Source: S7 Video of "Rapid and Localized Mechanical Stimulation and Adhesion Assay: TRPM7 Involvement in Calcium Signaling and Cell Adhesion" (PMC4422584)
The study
The authors built a device that vibrates a glass probe on the soft gel beside a cultured human umbilical vein endothelial cell (HUVEC). They use it to test how substrate adhesion and the ion channel TRPM7 affect the cell's calcium signal, comparing TRPM7 siRNA with non-targeting siRNA.

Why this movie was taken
It is the example for the non-targeting siRNA condition, the comparison for TRPM7 knockdown. The HUVEC was electroporated with non-targeting siRNA, expresses the Cameleon FRET calcium biosensor, and sits on a polyacrylamide gel. Colour represents the YPet/ECFP emission ratio, which reports intracellular calcium; no colour key is visible in the frames seen. The probe tip is placed about 6 µm from the cell edge and lifted after the brief vibration (about 207 Hz); its side is not stated. Single panel, 33 frames, before and after stimulation. Images were typically taken every 30 s before and as often as every 5 s after, with a pause to place the probe; no clock is visible. Scale bar 25 µm.

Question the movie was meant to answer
Does the calcium signal in this cell change after the mechanical stimulation, and if so where, when and for how long?

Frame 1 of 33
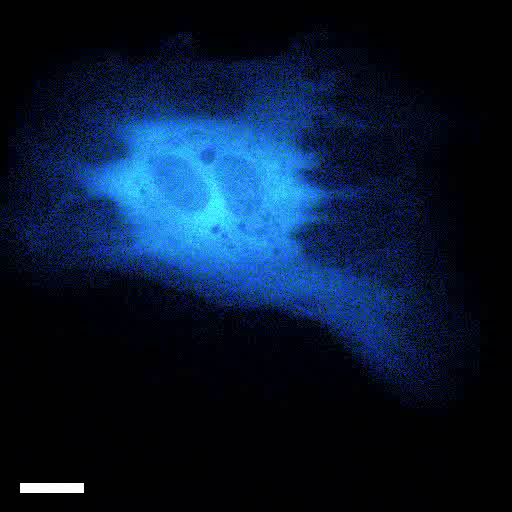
This endothelial cell is probably at rest, holding cytosolic calcium low before the probe vibrates the gel beside it. In endothelial cells generally, pumps move calcium out of the cell and into the ER, so opening plasma-membrane channels or releasing ER stores can raise cytosolic calcium within seconds. Cameleon reports this because calcium-bound calmodulin folds onto its partner peptide, bringing ECFP and YPet together and raising the emission ratio. Vibration should strain the gel and pull on the cell's adhesions. TRPM7, a calcium-permeable channel linked to mechanosensing, is the candidate being tested, and the non-targeting siRNA should leave it in place here.

The cell is well spread, with a thick centre, thin lamellae and a long extension, so it has adhesions through which gel strain could reach it. Two oval regions that hold less sensor are probably nuclei, suggesting a binucleate cell, although two closely apposed cells cannot be excluded. The ratio looks broadly uniform across the cell body, with no local calcium hotspot. The stronger signal between and around the nuclei probably reflects thicker, sensor-rich cytoplasm, and the speckle in the lamellae reflects too little sensor for a reliable ratio. Without a colour key, this frame serves as a relative baseline, not a calcium concentration.

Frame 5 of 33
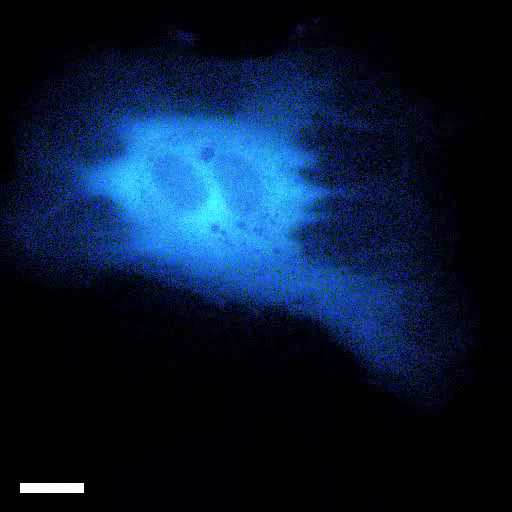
The endothelial cell holds its calcium steady across these five frames. The Cameleon ratio stays the same around the nuclei, in the cell body and along the extension, with no local rise at any edge and no wave, so calcium leak and pumping are probably in balance. If these are pre-stimulus images at the typical 30 s spacing, the baseline covers about two minutes, although sampling this sparse could miss brief calcium puffs or a short spike. The steadiness also suggests that neither the siRNA electroporation nor the imaging has left the cell with obvious spontaneous oscillations.

The cell stays spread and its pointed margins keep their places, so its adhesions are probably still bearing tension on the gel. Small sensor-excluding bodies beside the nuclei, probably vacuoles or vesicles, shift only slightly, as expected from ordinary organelle movement and small focus changes. Nothing here shows that the probe has acted yet.

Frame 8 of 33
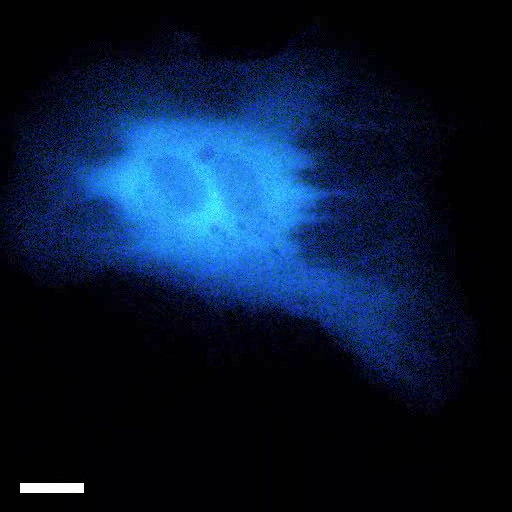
The endothelial cell is still holding its calcium at the resting level. Through frame 8 the Cameleon ratio shows no sustained rise in the cell body, over the nuclei, in the lamellae or along the extension, and no front spreads from any edge. Opening of many calcium channels or a large ER release would be expected to lift the ratio across much of the cell, so neither is evident here, although a small or brief local influx could be missed.

The cell also keeps its outline and pointed margins, with no retraction that would suggest lost adhesions. The vesicle-like bodies beside the nuclei look fainter by frame 8, but the cell's fine detail softens as well, so a small focus shift explains this better than vesicle loss. With no clock or visible probe, the steady ratio fits a longer pre-stimulus baseline but cannot prove that the vibration has not yet happened.

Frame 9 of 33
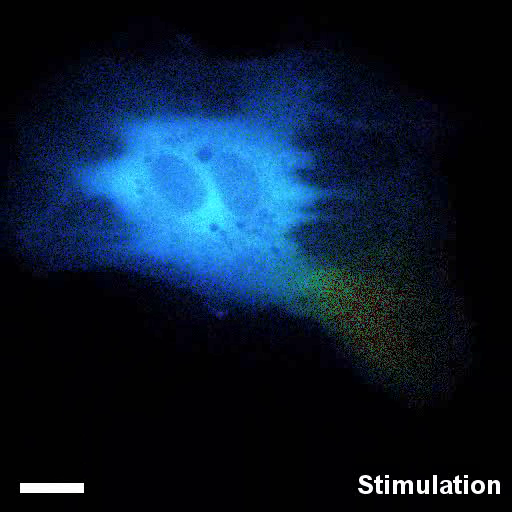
The endothelial cell now responds to the vibration with a strong calcium rise in its long extension and the thin lamella bordering it. In this frame, the first marked "Stimulation", the Cameleon ratio has shifted strongly along the extension. The shift grades away over roughly 20 to 30 µm where the extension joins the cell body, while the nuclei and the lamella on the opposite side stay at baseline. Although no key is shown, the shift almost certainly means higher calcium. The equally dim lamella across the cell did not change, so weak signal alone does not explain it.

Calcium probably enters through channels opened as gel strain pulls on nearby adhesions, with the probe likely beside the extension. In HUVECs stimulated with a similar device, strain was largest near the probe and chelating external calcium abolished the response in most cells (PMC3203865), which favours entry as the trigger. TRPM7 is a candidate, but local ER release could contribute. The gradient suggests calcium spreading toward the nuclei while buffers and pumps restrain it; one frame cannot show whether it will advance.

The extension remains spread, so the rise does not follow gross detachment. The label supports frames 1 to 8 as baseline, and the vesicles' sharp reappearance supports the earlier focus explanation.

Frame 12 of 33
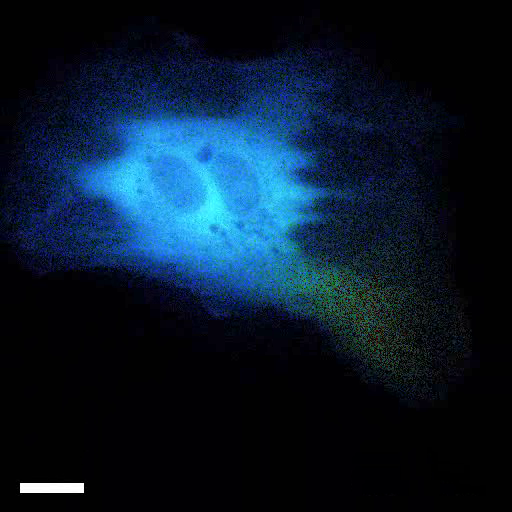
The endothelial cell is starting to clear calcium from its extension, while two weaker signals spread beyond it. The highest Cameleon ratios in the extension thin out across these frames. At its base the raised zone pushes about 8 µm toward the nuclei and peaks at frames 10 to 11, and the thin lamella bordering the extension peaks at the same time. Falling at the source while edging outward fits reduced entry or release, with diffusion and pumping flattening the gradient.

The cell body and nuclei also begin a faint rise from about frame 10, no more than about a tenth of the shift in the extension. It appears at nearly the same time from 40 to 90 µm beyond the base, which is faster and more even than diffusion alone should give. Weak ER release or slight entry elsewhere could explain it. A regenerative wave would be expected to cross at high amplitude, and none does. In earlier work with a similar device most HUVECs responded globally and a minority locally (PMC3203865); this cell is closer to the local type.

The "Stimulation" label is gone by frame 12, yet the extension is still raised. At 5 s per frame this is about 15 s after the first rise, so calcium outlasts a brief vibration. The extension keeps its overall shape, so its adhesions appear to hold.

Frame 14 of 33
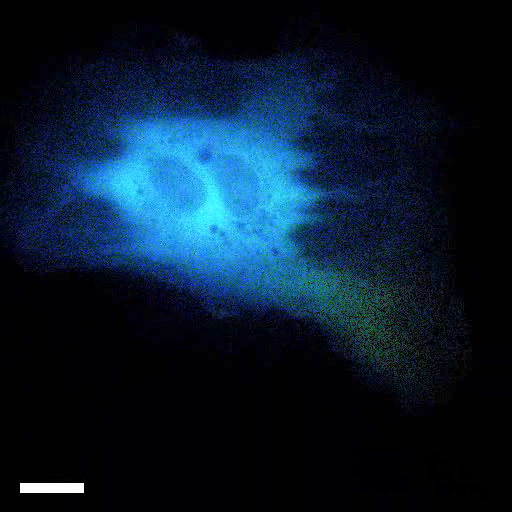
The endothelial cell is now removing calcium from the extension faster than it enters or is released, while the faint rise in the rest of the cell grows to its fullest. From frame 12 to 14 the highest Cameleon ratios become sparser along the extension. The strongly raised zone pulls back by about 10 µm from the base, so its slight advance toward the nuclei has reversed. Over the same frames the cell body, nuclei and far lamellae drift a little further above baseline, still by no more than about a tenth of the extension's peak shift.

A strong zone that shrinks back from its inner edge suggests that calcium is being buffered and pumped by plasma-membrane and ER pumps as it leaves the extension. The weak distal rise, continuing as its likely source declines, suggests calcium being shared through the cell with perhaps a little ER release, which stays far below a regenerative wave. The middle and outer extension is still raised, about 10 s later if frames are 5 s apart, so recovery is gradual; slow clearance, some lingering entry, or slow calcium unbinding from the sensor could each contribute.

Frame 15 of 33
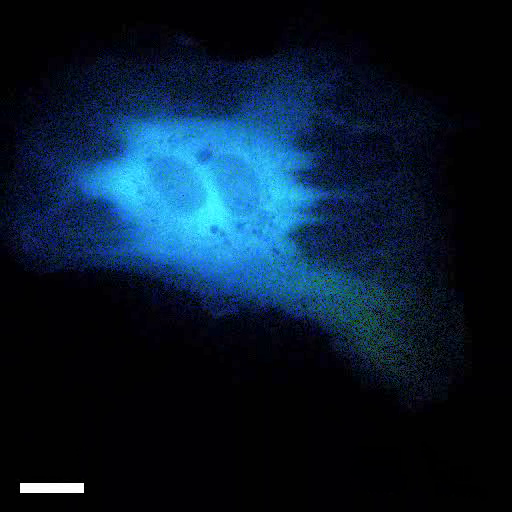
The endothelial cell keeps lowering calcium in its extension, and over this single step the signal loses both amplitude and reach. The highest Cameleon ratios, still scattered through the middle of the extension at frame 14, are now almost gone, leaving intermediate values that remain above the pre-stimulus level. The raised zone at the extension's base falls proportionally more than the middle, and its inner edge pulls outward by about 10 µm.

Faster loss at the base is what dilution into the larger cell body would add to pumping and buffering along the extension. The nuclei and most of the cell body hold their faint rise, neither growing nor clearing over this step. Calcium there therefore has not been amplified into a wave, and the strong response remains local. If frames are 5 s apart, the local rise has lasted about 30 s since frame 9, and recovery is still incomplete.

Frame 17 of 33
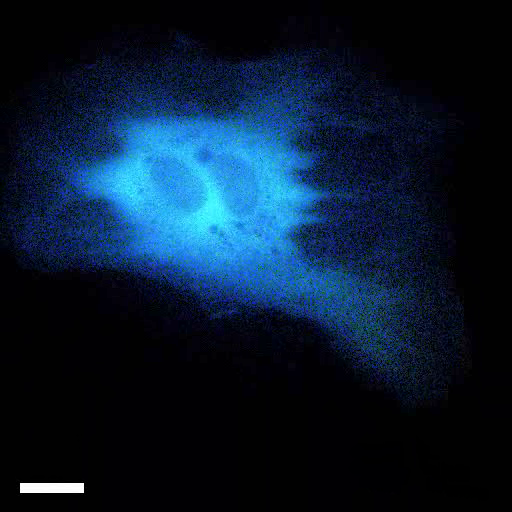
The endothelial cell has now brought most of its extension well down toward resting calcium, and the signal keeps withdrawing outward as it weakens. At frame 16 the Cameleon ratio has dropped at the base of the extension while the middle and outer part stay moderately raised. By frame 17 the base matches the cell body, leaving a modest residue farther out.

The base probably recovers first because it opens into the large cell body, where calcium can be diluted, buffered and pumped. The outer extension lies farther from that sink and closer to the likely site of entry. The steady decline with no rebound suggests that little calcium is still entering or being released there, though slow sensor unbinding could exaggerate the tail.

The nuclei and cell body keep their faint rise instead of clearing with the base. The strong response therefore remains local, but calcium elsewhere may have settled slightly above its earlier level. At 5 s per frame, the local response has lasted about 40 s. The extension keeps its overall shape, so the fall in ratio is recovery, not loss of the region being measured.

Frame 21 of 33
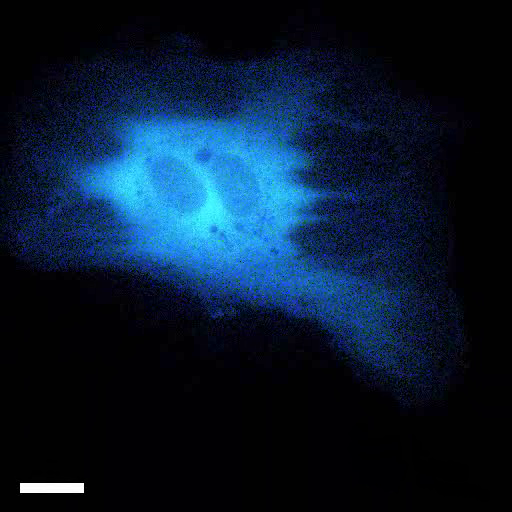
The endothelial cell has almost finished clearing the calcium it gained in its extension. From frame 17 to 19 a low rise in the Cameleon ratio lingers in the middle and outer extension. It thins through frame 20, and by frame 21 about a tenth of the peak shift is left. This last part is slower than the earlier fall from the peak, as expected when pumps work on a shrinking calcium excess and buffers hand back bound calcium. Slow sensor unbinding or slight residual entry could also stretch the tail.

No second rise appears in the extension, and the faint rise in the nuclei and cell body neither grows nor clears. The stimulus therefore seems to have caused one strong local transient, without visible oscillation or a delayed large ER release. The steady offset in the body could be slightly higher calcium or a small drift in the sensor's two emissions. At 5 s per frame, it has taken about 60 s from first appearance to near-recovery in the extension. The pointed margins keep their places, so the cell recovers without visibly losing its spread shape.

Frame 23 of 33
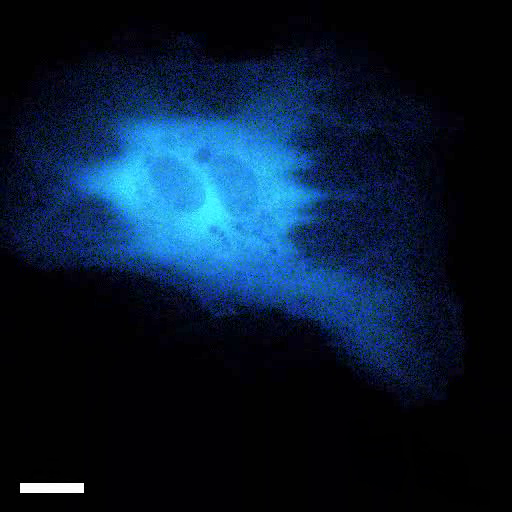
The endothelial cell has now returned its extension to nearly resting calcium. Across frames 21 to 23 the last trace of raised Cameleon ratio sinks toward the speckle. The extension then differs from the cell body mainly in having less sensor signal, as it did before stimulation. Entry or release there is probably again matched by pumping, though a small excess cannot be excluded.

No new rise starts in the extension, over the nuclei or in the lamellae, which further supports a single strong local transient. The faint rise in the cell body persists, so the whole cell has not demonstrably returned to its starting state. If frames are 5 s apart, this is about 70 s after the first rise, so the channels opened by the vibration have probably closed or carry too little calcium to outpace removal.

The vesicle-like bodies and pointed margins soften slightly in frame 23, but fine detail blurs throughout the cell, so a focus shift is likelier than vesicle loss. The extension stays spread, although its outer margin lies a few micrometres inside its pre-stimulus position.

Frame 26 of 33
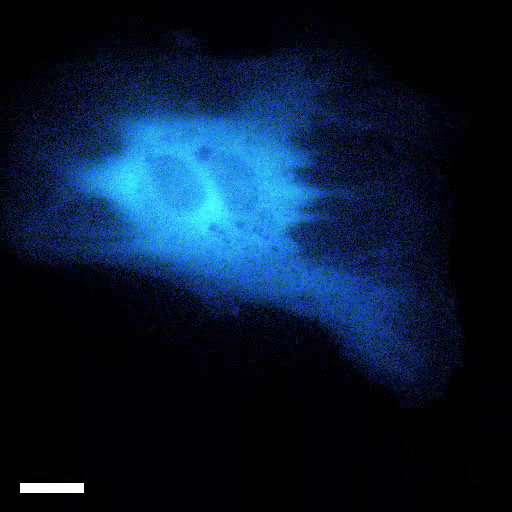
The endothelial cell's extension reaches and holds close to resting calcium through frame 26, as the last small excess in the Cameleon ratio disappears. The extension matches its pre-stimulus state, and no new rise appears there, over the nuclei or in the lamellae. At 5 s per frame, this is about 85 s after the first rise. Calcium entry and removal in the extension therefore appear balanced again, and the transient has not restarted.

The faint offset in the cell body and nuclei eases a little but remains. It is not a growing wave; it could be a slightly higher resting calcium or sensor drift, and the display cannot separate these. Whether the cell could respond to a second vibration is not tested here.

The extension and pointed margins remain spread, so the cell's adhesions probably still hold. The vesicle-like bodies beside the nuclei shift slightly and vary in sharpness, which fits ordinary organelle movement and small focus changes. Their continued visibility supports the earlier view that the softening in frame 23 was not vesicle loss.

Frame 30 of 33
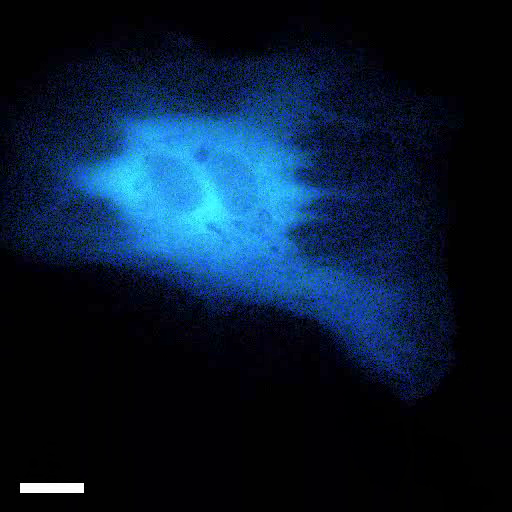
The endothelial cell keeps its extension at resting calcium through frame 30, about 105 s after the first rise if frames are 5 s apart, while the extension's outer margin begins to draw in. The Cameleon ratio shows no new rise in the extension, over the nuclei or in the cell body, so there is no sign of a late store-driven wave or oscillations. The faint body offset persists without growing.

The outer margin retreats by roughly 2 to 4 µm between frames 26 and 30, while the pointed margins of the cell body hold their places. The extension does not dim as this happens, so fading sensor is a poor explanation; a small local retraction of the thin edge is more likely, although focus may contribute. Ordinary lamellar turnover or actomyosin contraction could drive it. It comes as calcium in the extension is already near rest, so the movie does not tie it to the stimulus. A faint bulge on the cell's edge near the extension's base also fades, too weakly to interpret. The vesicle-like bodies beside the nuclei rearrange slightly, as expected from ordinary organelle traffic.

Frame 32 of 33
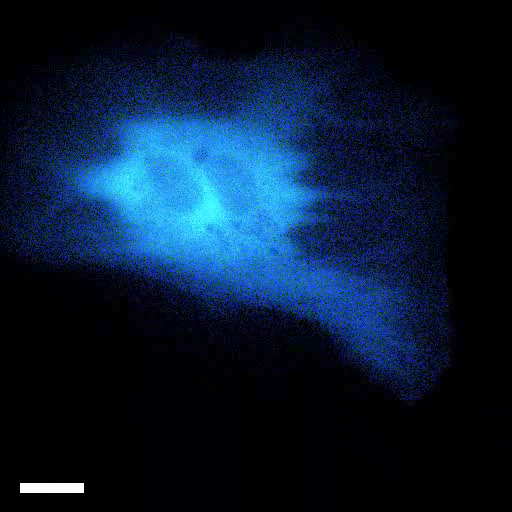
The endothelial cell keeps its extension at resting calcium, about 115 s after the first rise if frames are 5 s apart. From frame 30 to 32 the Cameleon ratio shows no new rise in the extension, over the nuclei or in the lamellae. A return to rest in the extension after one transient suggests that the stimulus left no sustained entry there large enough to detect. The cell body still carries its faint offset. In this control cell, the strong response is therefore one local rise in the extension that reversed within roughly a minute. How much of it passed through TRPM7 cannot be read from this cell alone.

The extension's outer margin continues to draw in slowly, by about 1 µm, while the extension holds or gains sensor signal. That favours a slow retraction or thickening of the thin edge over fading, and the pointed margins of the cell body stay put, so there is no general loss of adhesion. The vesicle-like bodies remain visible beside the nuclei.

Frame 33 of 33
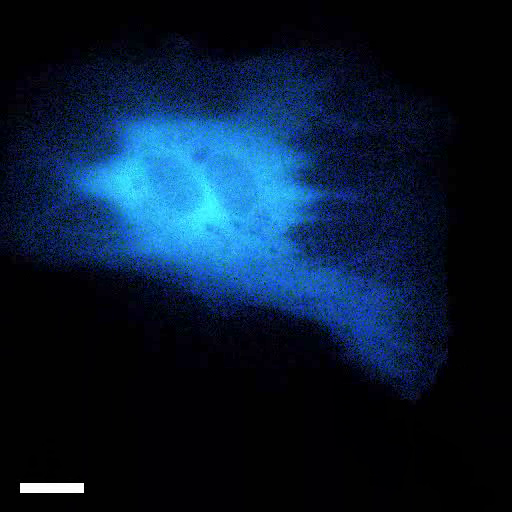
The endothelial cell ends the movie with its extension at resting calcium, about 120 s after the first rise if frames are 5 s apart. The Cameleon ratio does not visibly change from frame 32 in the extension, over the nuclei or in the lamellae, so removal still keeps pace with any leak, and no late store release or second transient appears.

Across the movie, this control cell answered the vibration with one strong rise in its extension and the lamella beside it, already present in the first "Stimulation" frame and close to gone about a minute later. The nuclei and most of the body showed only a faint rise that developed over the next few frames and remained to the end. That pattern fits local entry or release that failed to trigger a strong cell-wide wave. The lasting offset may be slightly raised calcium or sensor drift. TRPM7's share needs the knockdown comparison.

The pointed margins stay in place, so most adhesions probably still hold. The extension's outer margin has edged in again, ending several micrometres inside its pre-stimulus position, so the cell has slowly withdrawn or thickened that thin edge.

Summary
This control endothelial cell keeps cytosolic calcium low by balancing leak against removal, and Cameleon reports departures from that balance. The ratio stays steady through frames 1 to 8, about 3.5 minutes if frames are 30 s apart. In frame 9, marked "Stimulation", calcium is already raised along the long extension and the thin lamella bordering it, grading to baseline where they join the cell body. Gel strain probably pulled on nearby adhesions and opened calcium-permeable channels; local ER release may have contributed.

The strong signal advances about 8 µm inward by frame 11, then retreats and fades. At 5 s per frame, the peak is almost gone by 30 s (frame 15), the base matches the cell body by 40 s (frame 17), and the extension is near rest by 60 to 70 s (frames 21 to 23). Pumping, buffering and dilution into the cell body probably drive this recovery. Meanwhile a faint rise, about a tenth of the extension's shift or less, develops across the nuclei and body over frames 10 to 14 and persists to frame 33. The cell remains spread, although the extension's outer margin slowly draws in.

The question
Yes: calcium changes after stimulation. The strong rise is limited to the extension, its base and the adjoining lamella. It is present in frame 9, highest at frames 9 to 10, declines through frame 17 and is close to gone by frames 21 to 23. The rest of the cell shows only the faint, later rise. Frames 23 to 33 show no second response.

The movie answers where clearly, but when and how long only partly. Without a clock, one minute assumes 5 s frames, the shortest interval used, so it may be longer; onset falls between frames 8 and 9. Without a key, the size of the rise is unknown. In earlier HUVEC work with a similar device, most responses were global and depleting ER stores or blocking phospholipase C left mainly local ones (PMC3203865); this cell resembles the local type. One control cell cannot show TRPM7's share: the companion TRPM7-knockdown example also shows a strong local rise with a weaker one in the body.

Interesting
1. The faint rise appears almost together from 40 to 90 µm beyond the extension's base, and stays after the extension recovers. Weak ER release or slight entry elsewhere could start it; slightly raised resting calcium or unequal bleaching of the sensor's two colours could sustain it. The timing after stimulation is clear, the meaning of the plateau is not. In the knockdown example a similar faint rise decays. Test it with an unstimulated cell imaged at the same rate, a calcium-insensitive sensor, and IP3-receptor or store-pump block.

2. The extension's outer edge draws in by roughly 5 to 9 µm between frames 8 and 33, with much of it after frame 26, while the upper lamella holds its edge. The extension brightens late in this period, so fading sensor does not explain it. Slow contraction or ordinary lamellar turnover could. Confidence is moderate that the edge moved and low that calcium caused it. Test it with a membrane marker, an unstimulated control and myosin inhibition.

3. A faint bulge lies off the edge near the extension's base from frame 9 to about frame 26 and fades afterwards. It could be a transient ruffle or bleb, linked to strain or calcium, or a focus effect, because focus also changed at frame 9. Confidence is low. Image membrane and actin, with and without calcium chelation.

